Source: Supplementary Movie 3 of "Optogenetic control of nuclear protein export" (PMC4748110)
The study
The authors engineer LEXY, a genetically encoded tag based on a modified plant LOV2 light-sensing domain, meant to let blue light control where a tagged protein sits in the cell. They test it on different proteins and in different mammalian cell lines.

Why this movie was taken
It tests illumination of selected single cells. Live human HEK 293T cells express NLS-mCherry-LEXY: a constitutive nuclear localization signal, the red fluorescent protein mCherry and the tag. Grey shows mCherry fluorescence, i.e. where the fusion protein is. Single panel, confocal laser scanning microscope, 40x oil objective, 37 °C. Green circles (about 30 µm²) mark regions scanned with a 458 nm laser every 10 s for the first 10 min, followed by 20 min without blue light; the other cells in view are not targeted. Pulse length is given as 1 s in the caption but 30 ms in the methods. mCherry images every 10 s for 30 min; printed clock is minutes:seconds. No scale bar in the frames.

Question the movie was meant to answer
Does mCherry distribution or brightness change over time in targeted and untargeted cells, and if so where and when?

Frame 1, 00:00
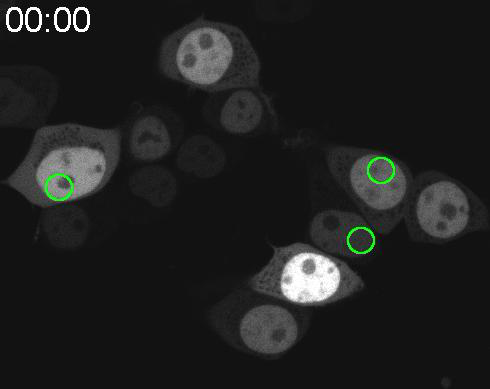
These HEK 293T cells hold NLS-mCherry-LEXY mainly in their nuclei, the state expected when import outpaces export. The NLS recruits importins, which carry the fusion through nuclear pores. From other work, LEXY hides a nuclear export signal in the Jα helix of its LOV2 domain. Blue light loosens that helix, letting the exportin CRM1, with RanGTP, bind the signal and carry the protein out; in darkness the helix refolds and import should win again.

At this starting point mCherry is concentrated in nearly every expressing nucleus, filling the nucleoplasm but depleted from round nucleoli. A weaker cytoplasmic pool, interrupted by small dark spots that are probably organelles or vesicles, shows that retention is incomplete; some dark-state export or newly made protein could explain it. Expression differs widely between cells, so each cell's nuclear-to-cytoplasmic ratio is more informative than its brightness. The brightest nucleus looks close to saturation, which could mask a small loss.

Three cells are targeted: a strong expressor, a moderate one, and a dim one squeezed between the moderate cell and the brightest, untargeted cell. The touching neighbours test whether export stays confined to the illuminated cell, and the later dark period tests whether it reverses.

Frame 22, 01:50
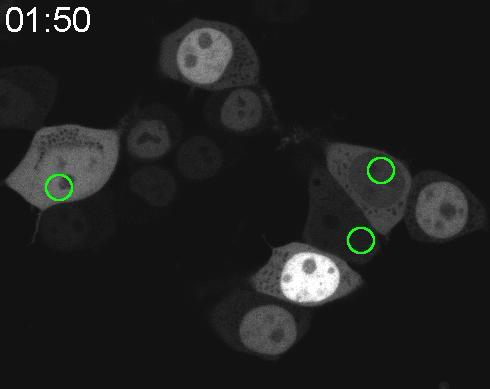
The three targeted cells are now exporting NLS-mCherry-LEXY faster than they reimport it. Their nuclei have dimmed while their cytoplasm has brightened, so the protein has moved rather than simply bleached. The shift is clear by 00:40. By 01:50 the moderate expressor's nucleus is darker than its cytoplasm, while the dim cell is nearly even. The strong expressor lags, its nucleus only about level with its cytoplasm; its larger cargo load may strain CRM1, or its spot near the nuclear edge may activate fewer molecules.

Each nucleus empties as a whole, not just inside the spot, as expected if the soluble protein mixes by diffusion much faster than it crosses the pores. The vesicle-like gaps stand out as the surrounding cytosol fills.

The bright cell touching the dim target and most other neighbours stay nuclear, so export is largely cell-specific. However, the faint untargeted cell beside the strong expressor also loses nuclear contrast, probably from stray blue light.

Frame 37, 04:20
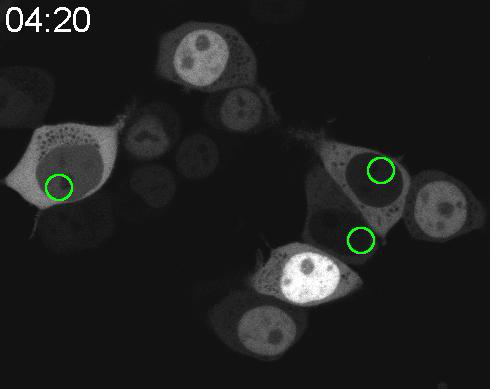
Export has now pushed the strong expressor's nucleus below its cytoplasm, as in the other two targets. It was already losing nuclear protein from the first pulses, but from a larger pool: it passes even at about 01:50, only some 20 to 30 seconds after the moderate and dim cells. By 02:40 its nucleus is clearly the darker compartment, at about 0.7 of the cytoplasmic signal, and by 04:20 it is near 0.4 as the cytoplasm keeps brightening. Its lag was therefore slower emptying, not a block, though cargo load and spot position both remain possible causes. The moderate and dim cells' nuclei are now strongly depleted.

Passive leakage could only even out the freely diffusing protein. Depletion below the cytoplasmic level, with the NLS still present, fits active export, probably by CRM1 using the RanGTP gradient, outrunning import. Repeated pulses presumably keep enough LOV2 in its lit state.

Most untargeted neighbours hold their nuclear protein without measurable dimming, so bleaching is minor. Two cells beside targets do respond. The brightest cell's cytoplasm gains steadily while its partly saturated nucleus begins to dim, and the faint cell touching the strong expressor shifts further toward its cytoplasm. Both fit weak export, probably driven by stray blue light.

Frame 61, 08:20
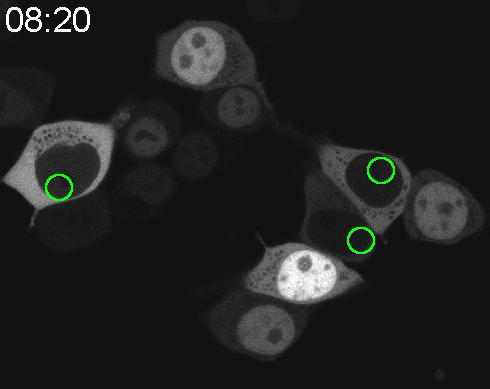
The strong expressor keeps exporting NLS-mCherry-LEXY while the other two targets have almost levelled off. Its nucleus darkens steadily through about 07:00 and more slowly after that. By 08:20 it is strongly depleted and set off against a bright cytoplasm, so its sharp outline, with a notch that has deepened on the side facing the vesicle-like gaps, now marks the nuclear boundary. The moderate and dim cells' nuclei, already depleted, change little, which suggests a steady state in which the pulses maintain export and the NLS still returns some protein.

The strong expressor was therefore slower but not limited to a shallow endpoint. That fits a large cargo load straining CRM1 until the nuclear pool shrinks, though slower activation from its spot position is not excluded.

Export is not perfectly confined to the targets. The brightest untargeted cell stays clearly nuclear, but its nucleus dims while its cytoplasm brightens further, an opposite change that neither bleaching nor focus drift predicts and that fits slow export. The faint untargeted cell touching the strong expressor has become almost even, its nuclear boundary nearly lost. Both cells lie next to an illuminated spot, so scattered or out-of-focus blue light probably reaches them at a lower dose. More distant cells stay nuclear.

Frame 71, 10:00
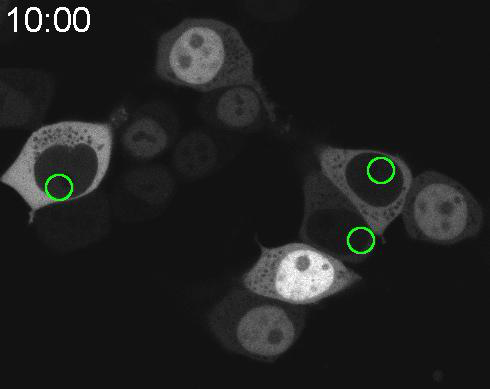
All three targeted cells now hold NLS-mCherry-LEXY near a cytoplasmic steady state as the illumination period ends. The strong expressor's nucleus is at most marginally darker than at 08:20, so its slow export has nearly run its course, and the moderate and dim cells' nuclei stay depleted without visible further loss. The flat level probably reflects balanced traffic rather than stopped transport: each pulse re-exposes the export signal, while importins still return some protein.

The untargeted cells touching the moderate and dim targets are still clearly nuclear after the full series of pulses, so control is largely cell-specific but graded. Since the first pulse the brightest cell's cytoplasm has gained about half again of its starting signal while its nucleus has dimmed, and the faint cell touching the strong expressor is now even throughout. Partial export from stray blue light is the likeliest reading for both; a return to the nucleus in darkness would confirm it.

This plateau is the baseline for the dark phase. In other work wild-type AsLOV2 relaxes at room temperature with a time constant of about 80 seconds (PMC3903614), so nuclear recovery lasting many minutes should depend mainly on import.

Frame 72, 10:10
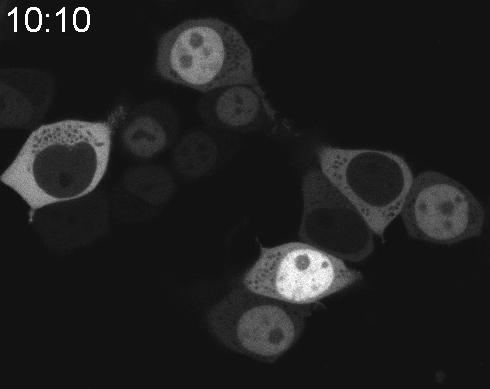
The three targeted cells have just lost their blue-light pulses, and NLS-mCherry-LEXY is still mainly cytoplasmic in all of them, with nuclei well below their cytoplasm. Some lag is expected: the Jα helix must refold before the export signal is hidden again, and importins must then carry the protein back through the pores. Ending the light removes the drive for export but does not itself move the protein.

No return is resolvable yet. The darker patch in the strong expressor's nucleus is probably the nucleolus that lay under the target mark until this frame, so its appearance is not a sign of import. Vesicle patterns and fine cell edges, including those of untargeted cells, changed more in this step than in the ones around it, so a small focus shift or a pause between the two recordings probably occurred, and very small brightness changes here should not be read as transport.

The bright untargeted neighbours keep mainly nuclear protein, and the faint one touching the strong expressor remains even. Sustained nuclear gain with cytoplasmic loss would show real recovery.

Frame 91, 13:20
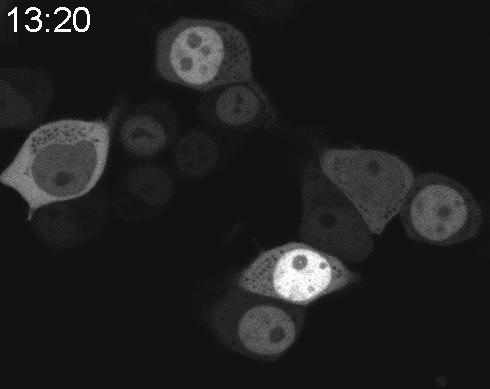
The three targeted cells are now carrying NLS-mCherry-LEXY back into their nuclei, so the light-driven export is reversing in the dark. The rise is clear by 10:40 and steady after that, while all three cytoplasms dim, which indicates transfer between compartments.

The dim cell evens out first, at about 12:20, and by 13:20 its nucleus is already slightly brighter than its cytoplasm, a first sign of active import, since leakage could only equalise the two. The moderate cell is close to even by 13:20, its nuclear boundary almost lost while a nucleolus stands out as a gap in the refilled nucleoplasm. The strong expressor's nucleus is only at about half its cytoplasmic level. Spot position cannot directly slow recovery in darkness, so heavy cargo load, perhaps straining importins, is a likelier cause here, though its deeper depletion may contribute. Minutes of refilling are consistent with transport, rather than LOV2 refolding, setting the pace.

The neighbours that had leaked protein recover too. The faint untargeted cell touching the strong expressor regains a nucleus clearly brighter than its cytoplasm, and the brightest cell's nucleus brightens as its cytoplasm dims. Reversal on darkness argues that stray light, not bleaching, had driven their export.

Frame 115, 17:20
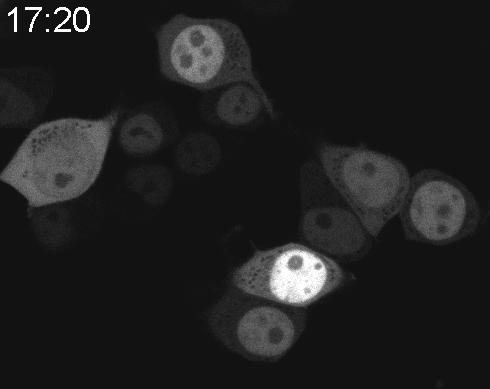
NLS-mCherry-LEXY is now being actively imported in the dark: two of the three targeted nuclei have filled well beyond their cytoplasm. The dim cell leads, its small excess of 13:20 growing to about three times the cytoplasmic signal by 17:20. The moderate cell passes even at about 14:30, then gains nuclear contrast, obvious by 16:40. Passive leakage alone could not build this excess, so importins reading the NLS, with the export signal presumably hidden again, are the likely cause.

The strong expressor's nucleus rises steadily while its cytoplasm dims. By 17:20 the two are almost level, its nuclear boundary nearly lost around a dark nucleolus. Recovery thus follows expression rank, as expected if import capacity is limited, though three cells cannot prove it.

Untargeted cells that had exported some protein finish much of their return here. The brightest cell's cytoplasm keeps dimming as its nucleus brightens, and the faint cell touching the strong expressor clears its cytoplasm back to about the starting level. Other untargeted nuclei change little.

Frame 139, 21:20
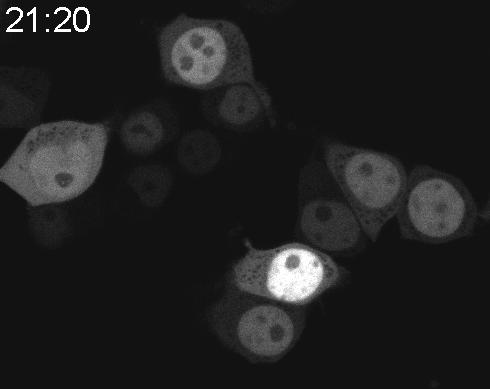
Active import has now taken hold in the strong expressor too, so all three targeted cells carry NLS-mCherry-LEXY above its cytoplasmic level in the dark. The strong expressor's nucleus is level with its cytoplasm until about 18:40, edges above it by 19:20, and by 21:20 is modestly but clearly brighter, its notched outline reappearing with the contrast reversed. Its late crossing was therefore a delay in recovery rather than equilibration by leakage, and the order still matches expression rank.

The moderate cell keeps accumulating nuclear protein as its cytoplasm dims, and the dim cell's nucleus stands out further from its faint cytoplasm. This continued transfer, long after LOV2 should have relaxed, fits import as the slow step.

Recovery is incomplete: the moderate and especially the strong expressor remain less nuclear than their untargeted neighbours. Those neighbours stay nuclear with little change, so the refilling is specific to cells that had exported their protein.

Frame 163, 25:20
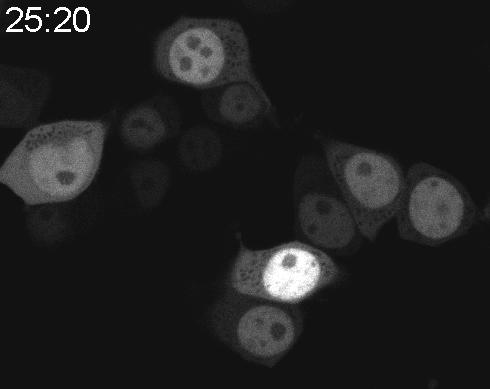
Import of NLS-mCherry-LEXY continues in the dark, now most visibly in the strong expressor, which started furthest behind. Its nucleus gains contrast gradually across the interval and by 25:20 stands clearly above a slightly dimmer cytoplasm. There is no sudden step, as expected if importins are steadily working through a large cytoplasmic pool.

The moderate and dim cells change much less. Both nuclei stay clearly above their cytoplasm with at most a small further gain, so net import there is probably slowing as the remaining cytoplasmic cargo runs down and residual export or leakage offsets more of it. Absolute nuclear brightness hardly rises, and mild bleaching could hide some of the gain.

The brightest untargeted cell and the other nuclear neighbours keep their distribution. The extra nucleolar gap now visible in the dim nucleus more likely reflects a small focus or nuclear shift than new import. The strong expressor still retains a substantial cytoplasmic pool, so its recovery remains incomplete 15 minutes after the light stopped.

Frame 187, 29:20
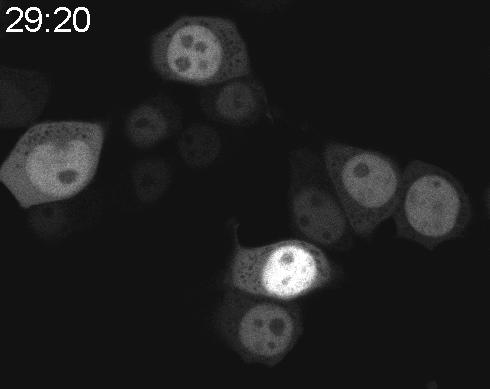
NLS-mCherry-LEXY import is still running slowly in the strong expressor, while the moderate and dim cells have reached a near-steady dark state. The strong expressor's nucleus gains a little more and now stands at about 1.6 times its cytoplasm, up from 1.4 at 25:20 but short of the 2.5 it began with, so 19 minutes of darkness have reversed the traffic without fully restoring the starting distribution. The moderate and dim nuclei hold their brightness and contrast. Most untargeted nuclei are also steady, so bleaching is minor. New nucleolar gaps in the dim and brightest nuclei fit a changed optical section.

Export and return differed in pace. Under pulses the targeted nuclei lost half of their eventual change in about 1 minute (dim, moderate) to 2.3 minutes (strong expressor); in darkness the same measure was about 3, 5 and 6 minutes. Approach to a new balance should be faster when export runs on top of import, so the gap fits a strong added export drive set against slower NLS import, with LOV2 decay and residual dark-state export, seen with LEXY in other work (PMC8387026), perhaps delaying the return further. The bright untargeted neighbours remain nuclear.

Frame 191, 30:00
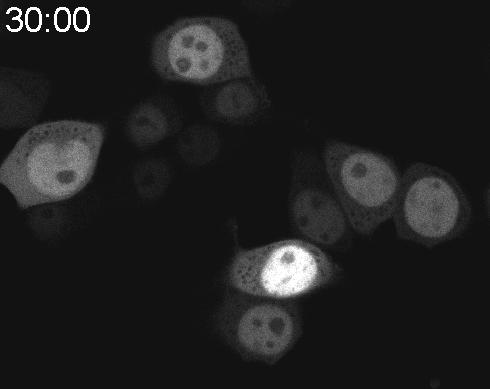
NLS-mCherry-LEXY is holding its dark distribution as the movie ends, with no net transport resolvable over these last 40 seconds. The moderate and dim targets stay clearly nuclear. The strong expressor's nucleus remains only modestly above a cytoplasm that still holds a large pool, so 20 minutes of darkness restored nuclear accumulation but not its starting level. Its earlier rise had not clearly stopped, so 40 seconds without visible change is too short to show a true endpoint. Whether it would recover fully with more time is unknown, since slow import and continuing dark-state export would look alike here.

The brightest untargeted cell keeps its protein nuclear and its cytoplasm steady, somewhat above the starting level. Its shape and nucleolar gaps vary only as much as a small change of optical section would explain.

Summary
NLS-mCherry-LEXY shuttles through nuclear pores, and its location reflects the balance between importins reading the NLS and export through the light-exposed signal in LEXY, known from other work to use CRM1 (PMC8387026). At 00:00 import dominates and the protein is mostly nuclear. Under blue pulses the three targeted cells export it: transfer to the cytoplasm is clear by 00:40, the moderate and dim cells pass even at about 01:30, and the strong expressor at about 01:50. Nuclei end well below their cytoplasm, near a plateau by 10:00, so export is active rather than leakage.

In darkness the direction reverses. The dim cell passes even at about 12:20, the moderate cell at about 14:30, and the strong expressor at about 18:40. Accumulation above the cytoplasmic level shows active import. By 30:00 the moderate and dim cells are clearly nuclear, while the strong expressor keeps a large cytoplasmic pool. Most untargeted cells stay nuclear throughout, but two beside targets export partly and recover in darkness.

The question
Yes. In targeted cells mCherry moves from nucleus to cytoplasm during illumination, mostly in the first minutes and up to about 08:20 in the strong expressor, and returns in darkness from about 10:40. Opposite brightness changes in the two compartments show redistribution, not bleaching, and most untargeted nuclei end near their starting brightness. Most untargeted cells keep clearly nuclear protein, so control is largely cell-specific.

It is not absolute. The brightest cell, touching the dim target, stays nuclear, but its cytoplasm gains about half again of its starting signal by 10:00 while its nucleus dims, and both changes largely reverse in darkness. The faint cell touching the strong expressor becomes fully even and recovers. The limits are three targeted cells, a brightest nucleus partly saturated, incomplete recovery of the strong expressor, and no LOV2-dead control.

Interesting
First, the faint untargeted cell touching the strong expressor is even by 08:20 to 10:00 and clearly nuclear again by 13:20, and the brightest cell shows a weaker version. Reversal at light-off makes stray blue light activating their LEXY the likely cause; confidence is fairly high for the reversible shift, lower for how the light arrives (scatter or the out-of-focus beam). Varying spot distance and laser power, with a light-insensitive LEXY mutant, would test this.

Second, return to the nucleus follows expression rank: nuclear half-times are about 3, 5 and 6 minutes for the dim, moderate and strong cells. Cargo load may saturate importins, or the strong expressor may differ in health or dark-state export. In the paper's whole-field HEK 293T movie the brightest cells also return somewhat more slowly, which supports the trend weakly. Measuring import rates across many cells of known expression, with and without extra importin or a CRM1 inhibitor, would separate these.

Third, the strong expressor's nucleus develops a notch during illumination, shallow at 04:20 and sharp by 10:00, facing a cluster of dark vesicle-like gaps. This could be a centrosomal or Golgi region indenting the nucleus, or a changed optical section. The arrangement is fairly clear, its identity a guess; centrosome, Golgi and lysosome markers with z-stacks would show it.

